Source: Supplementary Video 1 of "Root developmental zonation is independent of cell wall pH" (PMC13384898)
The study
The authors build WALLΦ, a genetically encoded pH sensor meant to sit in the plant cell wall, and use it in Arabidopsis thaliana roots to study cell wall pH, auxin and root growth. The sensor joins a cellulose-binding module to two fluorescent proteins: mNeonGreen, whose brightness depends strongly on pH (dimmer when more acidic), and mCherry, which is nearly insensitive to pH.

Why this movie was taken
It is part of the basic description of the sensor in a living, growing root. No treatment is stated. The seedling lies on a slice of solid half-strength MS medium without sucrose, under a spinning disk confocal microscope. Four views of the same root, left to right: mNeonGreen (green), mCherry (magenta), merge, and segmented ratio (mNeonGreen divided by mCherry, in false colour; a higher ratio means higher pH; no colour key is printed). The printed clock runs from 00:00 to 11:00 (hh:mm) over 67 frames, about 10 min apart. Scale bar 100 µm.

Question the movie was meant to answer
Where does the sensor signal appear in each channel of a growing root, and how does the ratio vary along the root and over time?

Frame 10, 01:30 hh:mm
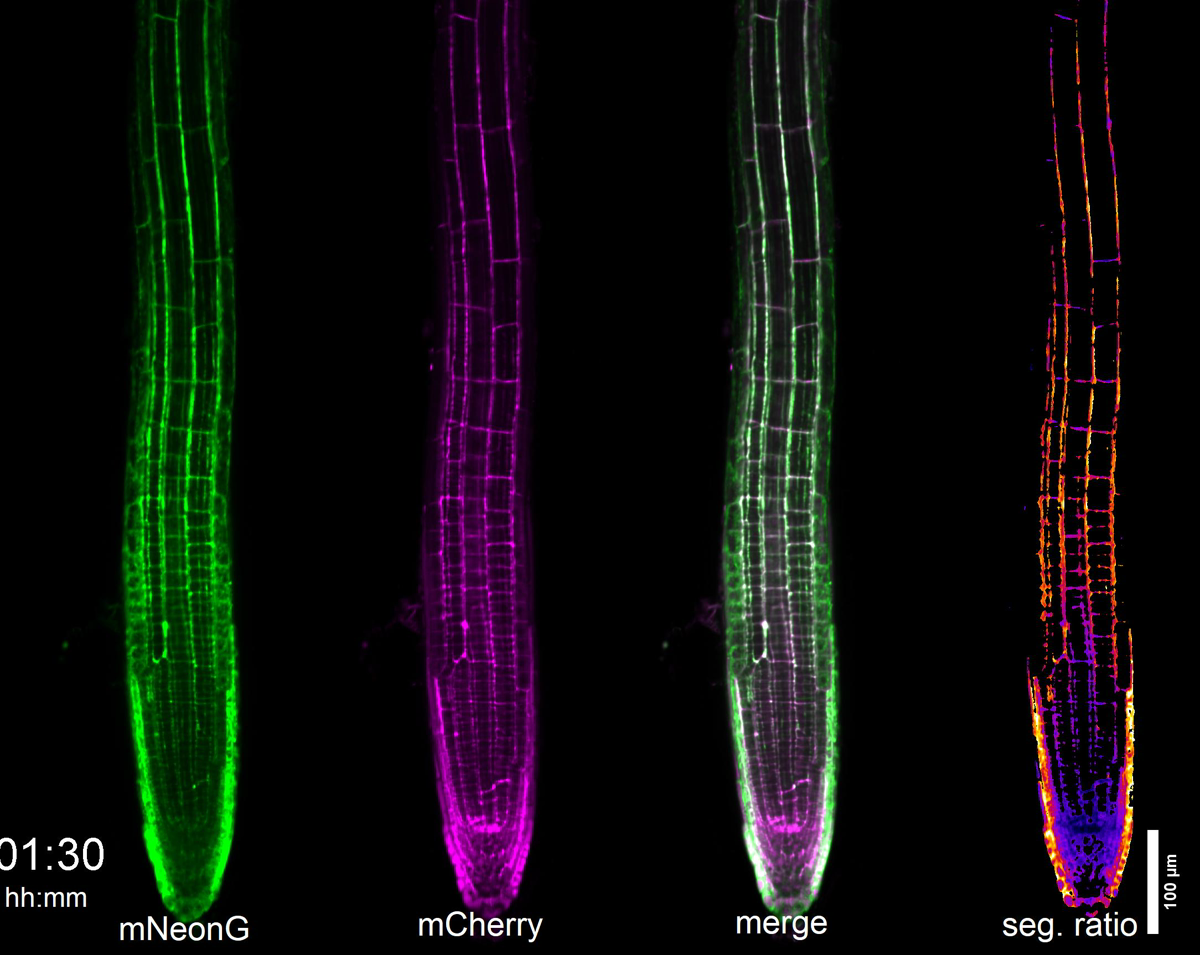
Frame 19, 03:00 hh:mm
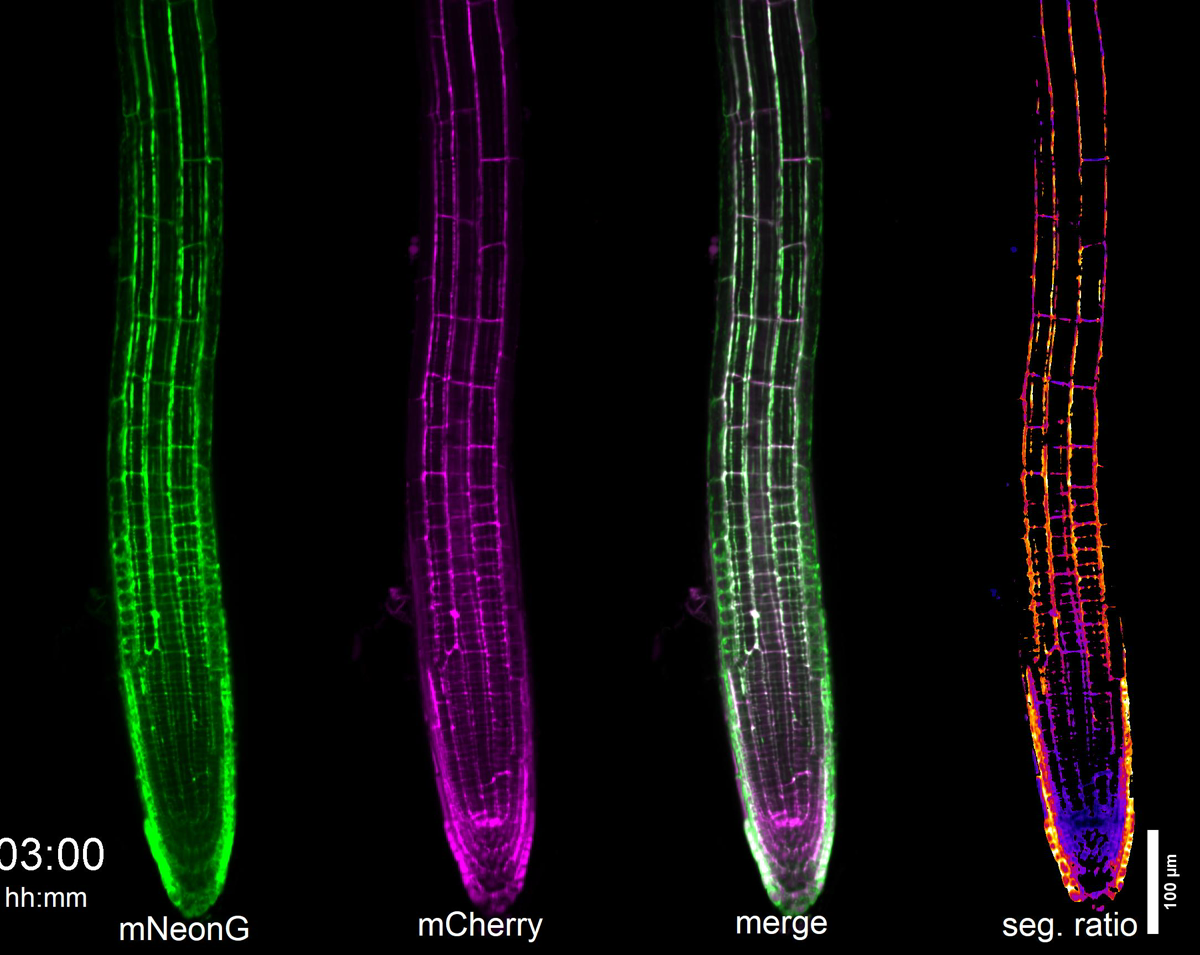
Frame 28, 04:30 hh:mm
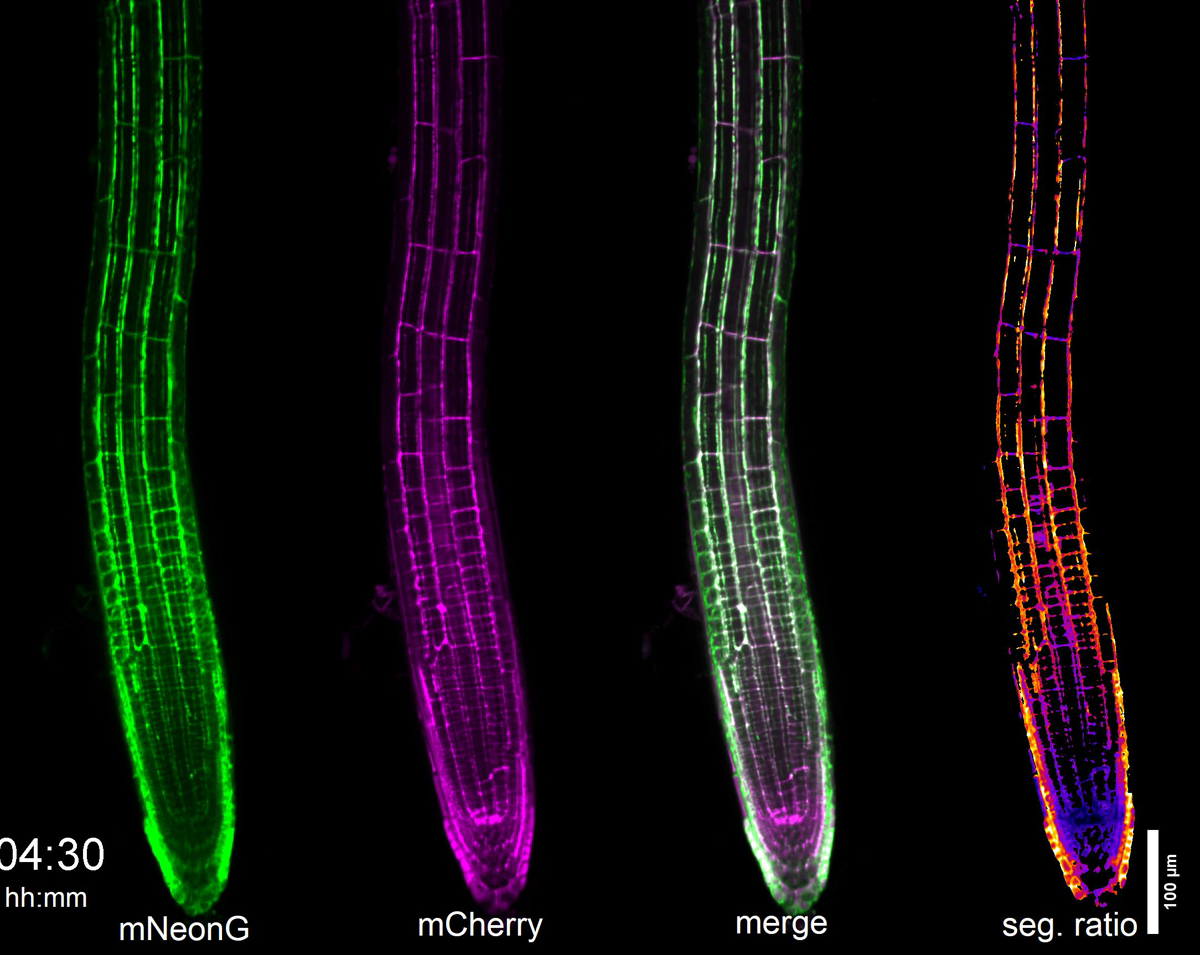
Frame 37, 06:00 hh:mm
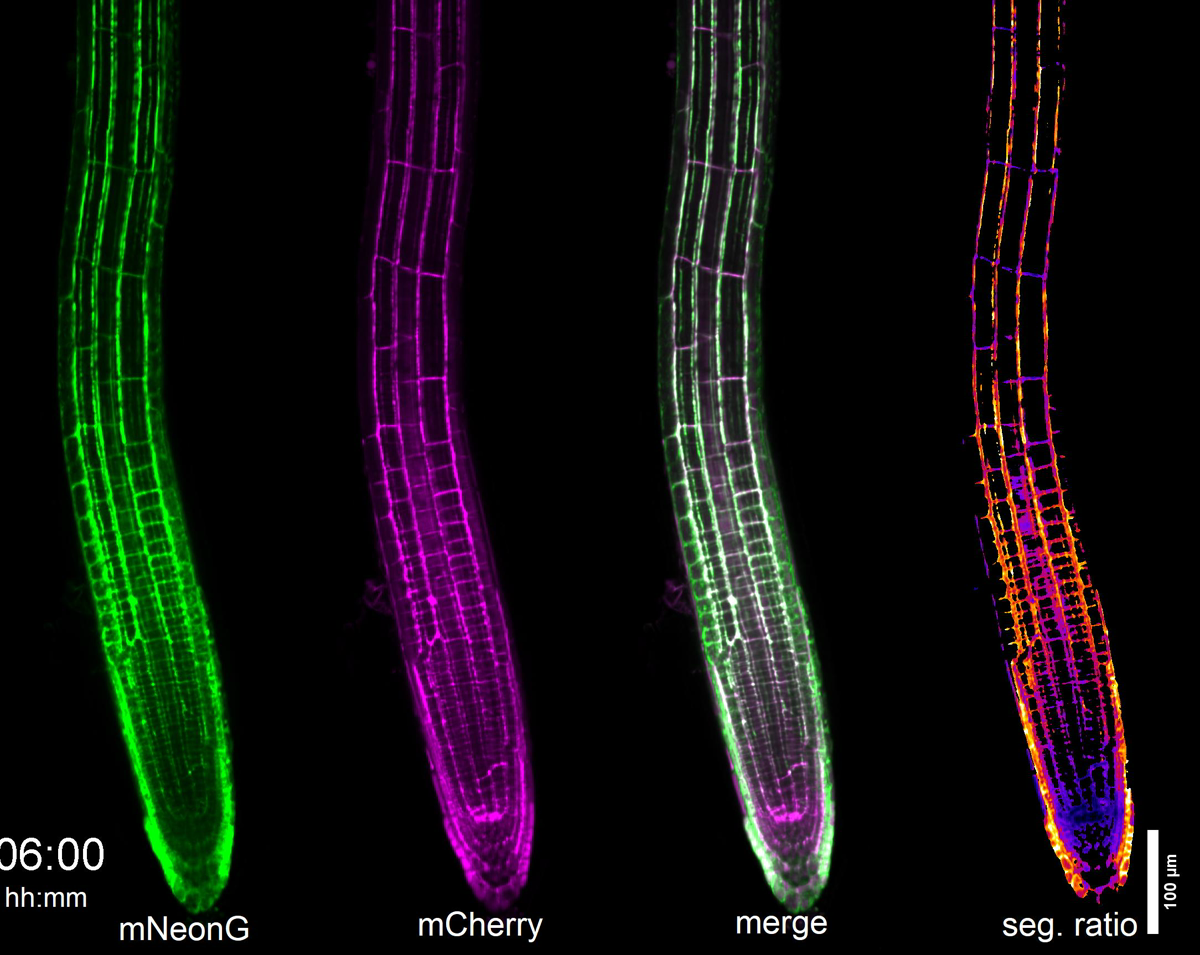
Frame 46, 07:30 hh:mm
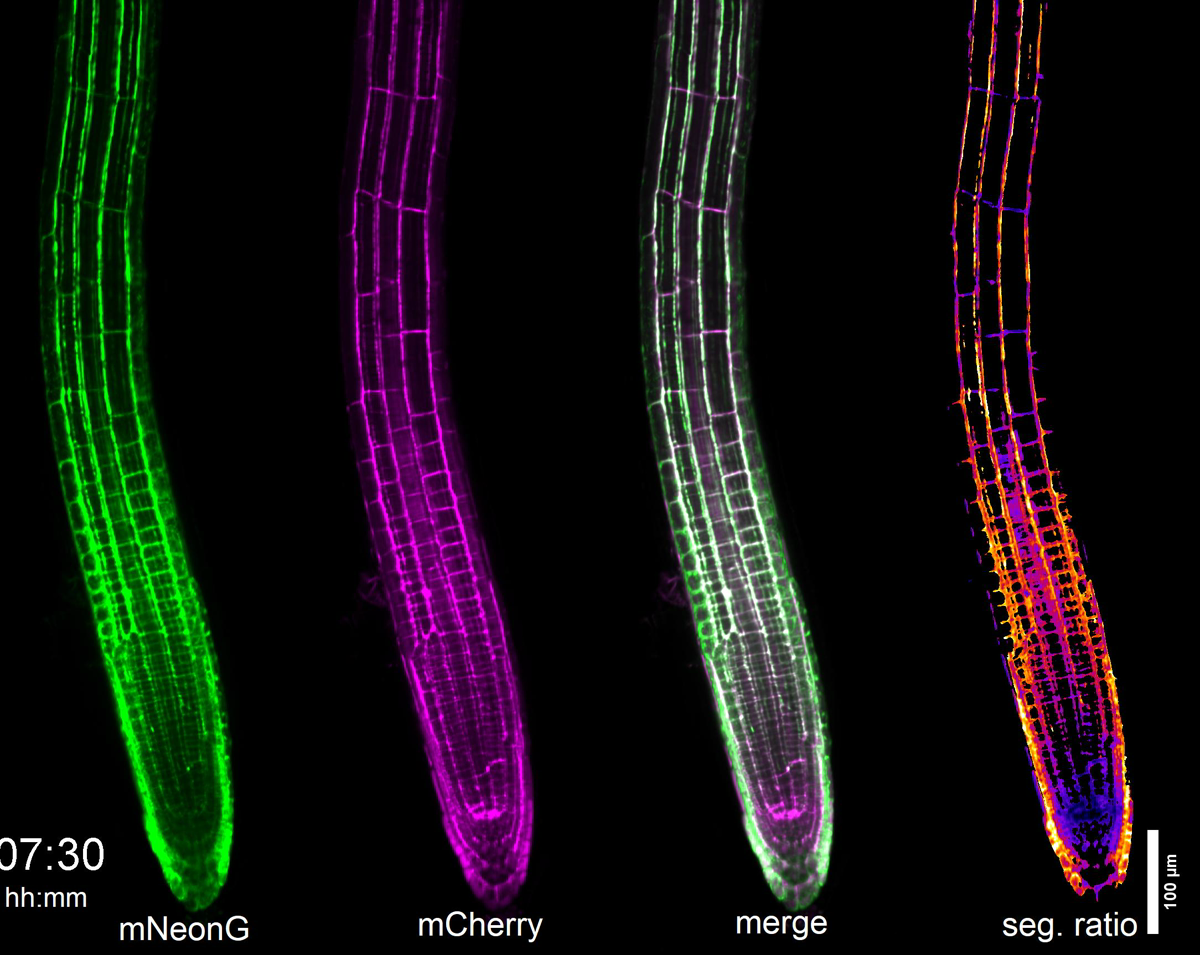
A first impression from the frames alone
Side-wall signal breaks into mNeonGreen-rich beads and dashes as cells elongate. Seen: from about 01:30 several longitudinal walls are no longer smooth lines. mNeonGreen forms bright dashes, and the segmented ratio shows rows of very high-ratio dots, while mCherry looks more continuous. The notes treat these walls as uniform and high. Inference: the dashes could be (a) thin cytoplasm with secretory-pathway sensor at near-neutral pH, pressed against the wall by the vacuole, (b) wall-bound sensor separating into patches as the wall stretches, (c) less acidic wall microdomains, or (d) segmentation of a wall oblique to the optical plane. Option (a) matters most, because it could produce part of the side-wall versus cross-wall contrast without a wall pH difference.

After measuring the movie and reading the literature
Beads of wall sensor stretch with the wall
In one growing Arabidopsis root, most bright beads of pH sensor along four traced side walls stayed with the same piece of wall for one to two hours while it stretched, so they are unlikely to be freely moving cell contents, and about half of their brightness variation also appears in the nearly pH-insensitive red colour.

Which structure makes the beads was not tested: that needs plasmolysis, z-stacks, wall and ER co-labels, or a pH clamp. What can be tested is whether they behave like moving cell contents or like part of the wall.

The beads are real in mNeonGreen in all four walls traced in this one root. Two parts of the first description are wrong. mCherry is beaded too and accounts for 46-61% of the mNeonGreen bead variance. And elongation does not create them: they can be traced back to the transition zone, and their contrast does not grow systematically while the material doubles in length.

Cytoplasm pressed against the wall should reshuffle between frames ten minutes apart. Instead, predicting each wall's movement from mCherry in the other walls recovers the mNeonGreen pattern with correlation about 0.9, against 0.1 by chance. After one hour the tracked place beats every random place in 67 of 68 windows, a stretched match beats a rigid one in 68 of 68, and 273 of 361 beads are found again (129 by chance). After two hours: 57 of 60, 59 of 60, and 229 of 333 (132 by chance). After four hours it fades: 35 of 44, 35 of 44, and 154 of 267 (95 by chance), with one wall failing. The windows overlap, so these are not independent trials. The thread between two walls persists too. Bead spacing by peak counting did not show the expected rise.

So the pattern belongs to the wall or to something anchored to it. The half shared with mCherry is probably the amount of sensor or wall in the optical section. The green-only half also stays in place for one to two hours with cross-wall junctions masked; it may be stable pH differences, unequal fluorophore maturation, anchored ER or display offset. The unbound sensor apo-pHusion shows a weaker version in two of three walls over ten minutes, so cellulose binding is not needed.

The source paper already says that intracellular mNeonGreen, probably ER, contaminates the signal, and considers secretion bias. Its figures show patchy walls, and the kymograph in Fig. 3f seems to show patches staying put for 20 minutes; a referee noted patchiness. I found no measurement of it. What is added is tracking over hours through wall stretch. It argues against reshuffling cytoplasm as the source of these beads, but does not clear the side-wall versus cross-wall contrast, because a smooth ER layer would escape this test.

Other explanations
(a) Mobile cytoplasm/ER: the authors state intracellular, mNeonGreen-dominated signal that can contaminate segmentation; ED Fig. 2b shows green flecks by a smoother Calcofluor wall. Against: ER and streaming cytoplasm rearrange in seconds to minutes (established knowledge), while 273 of 361 beads are refound at 60 min, chance 129. In Supp. Video 2, one wall beside mottled green cytoplasm gave G 0.55 but mRFP1 0.77 on the same trace, a partial control. As main source of the beads about 8%. A smooth or fluctuating ER haze raising side-wall ratio is NOT excluded.
(a') ER anchored at wall sites such as plasmodesmata: would ride the wall and be green-rich; about 15% for the green-only half.
(c) Less acidic wall microdomains: consistent with ratio persistence at 1-2 h, but ratio follows G (r 0.49-0.68) and not positively R (-0.33 to 0.08), as ER, offset or numerator noise would give; about 15%.
(d) Fixed geometry or oblique wall: a live cause of the shared half, about 30%. Thresholding is not the cause in the four walls: beads are in unsegmented panels and the mask covers 95-99% of them; the thread is chopped in the ratio panel.
(e) Noise, drift, compression: excluded for 1-2 h by random-place controls. Saturation: at most 1% of pixels at rows 60-300, up to 55% in the late transition zone, and up to 16% in followed windows, where it would flatten beads, not make them.

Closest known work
Nearest: PMC13384898 (source, opened). Same: patchy walls, ER contamination stated, and Fig. 3f shows what look like stationary ratio patches for 20 min. Left as new: tracking over hours in the moving, stretching wall, with counts, and the mCherry share (about half). PMC12922733 (opened, passages): plasmodesmal pit fields mapped in Arabidopsis root interfaces; no growth tracking of a wall sensor in those passages. PMC12416715 (opened, passages): pit fields as low-propidium-iodide regions; cites Seagull 1983 on plasmodesmata and root cell elongation (not opened), the nearest idea of wall features spreading with growth. PMC12290282 (opened, passages): root extracellular pH against cell length; no bead result there. PMC6508812, PMC10414970 (not opened): apoplast fluorescent proteins; root surface pH.

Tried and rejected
Against or unhelpful: bead spacing by peak counting did not rise clearly with distance from the tip (medians 12-22 px), probably because the fixed-scale filter sets it, so the direct spacing prediction is not shown and stretched-versus-rigid matching was used. At 240 min W4 preferred stretch in only 5 of 11 windows and W1 ratio persistence was 0.03. My first statement that beads are mostly shared with mCherry is narrowed to about half. First ratio sd values had a normalisation floor; replaced by log ratio. Off-wall controls (main movie 0.45-0.75 at 10 min; Supp. Video 2 0.84-0.87) include real walls and cross-walls and are not clean moving-cytoplasm controls. W1 and W4 tracing is wrong in places at the top and early. Two searches for stretched or wall-fixed sensor patterns found no match.

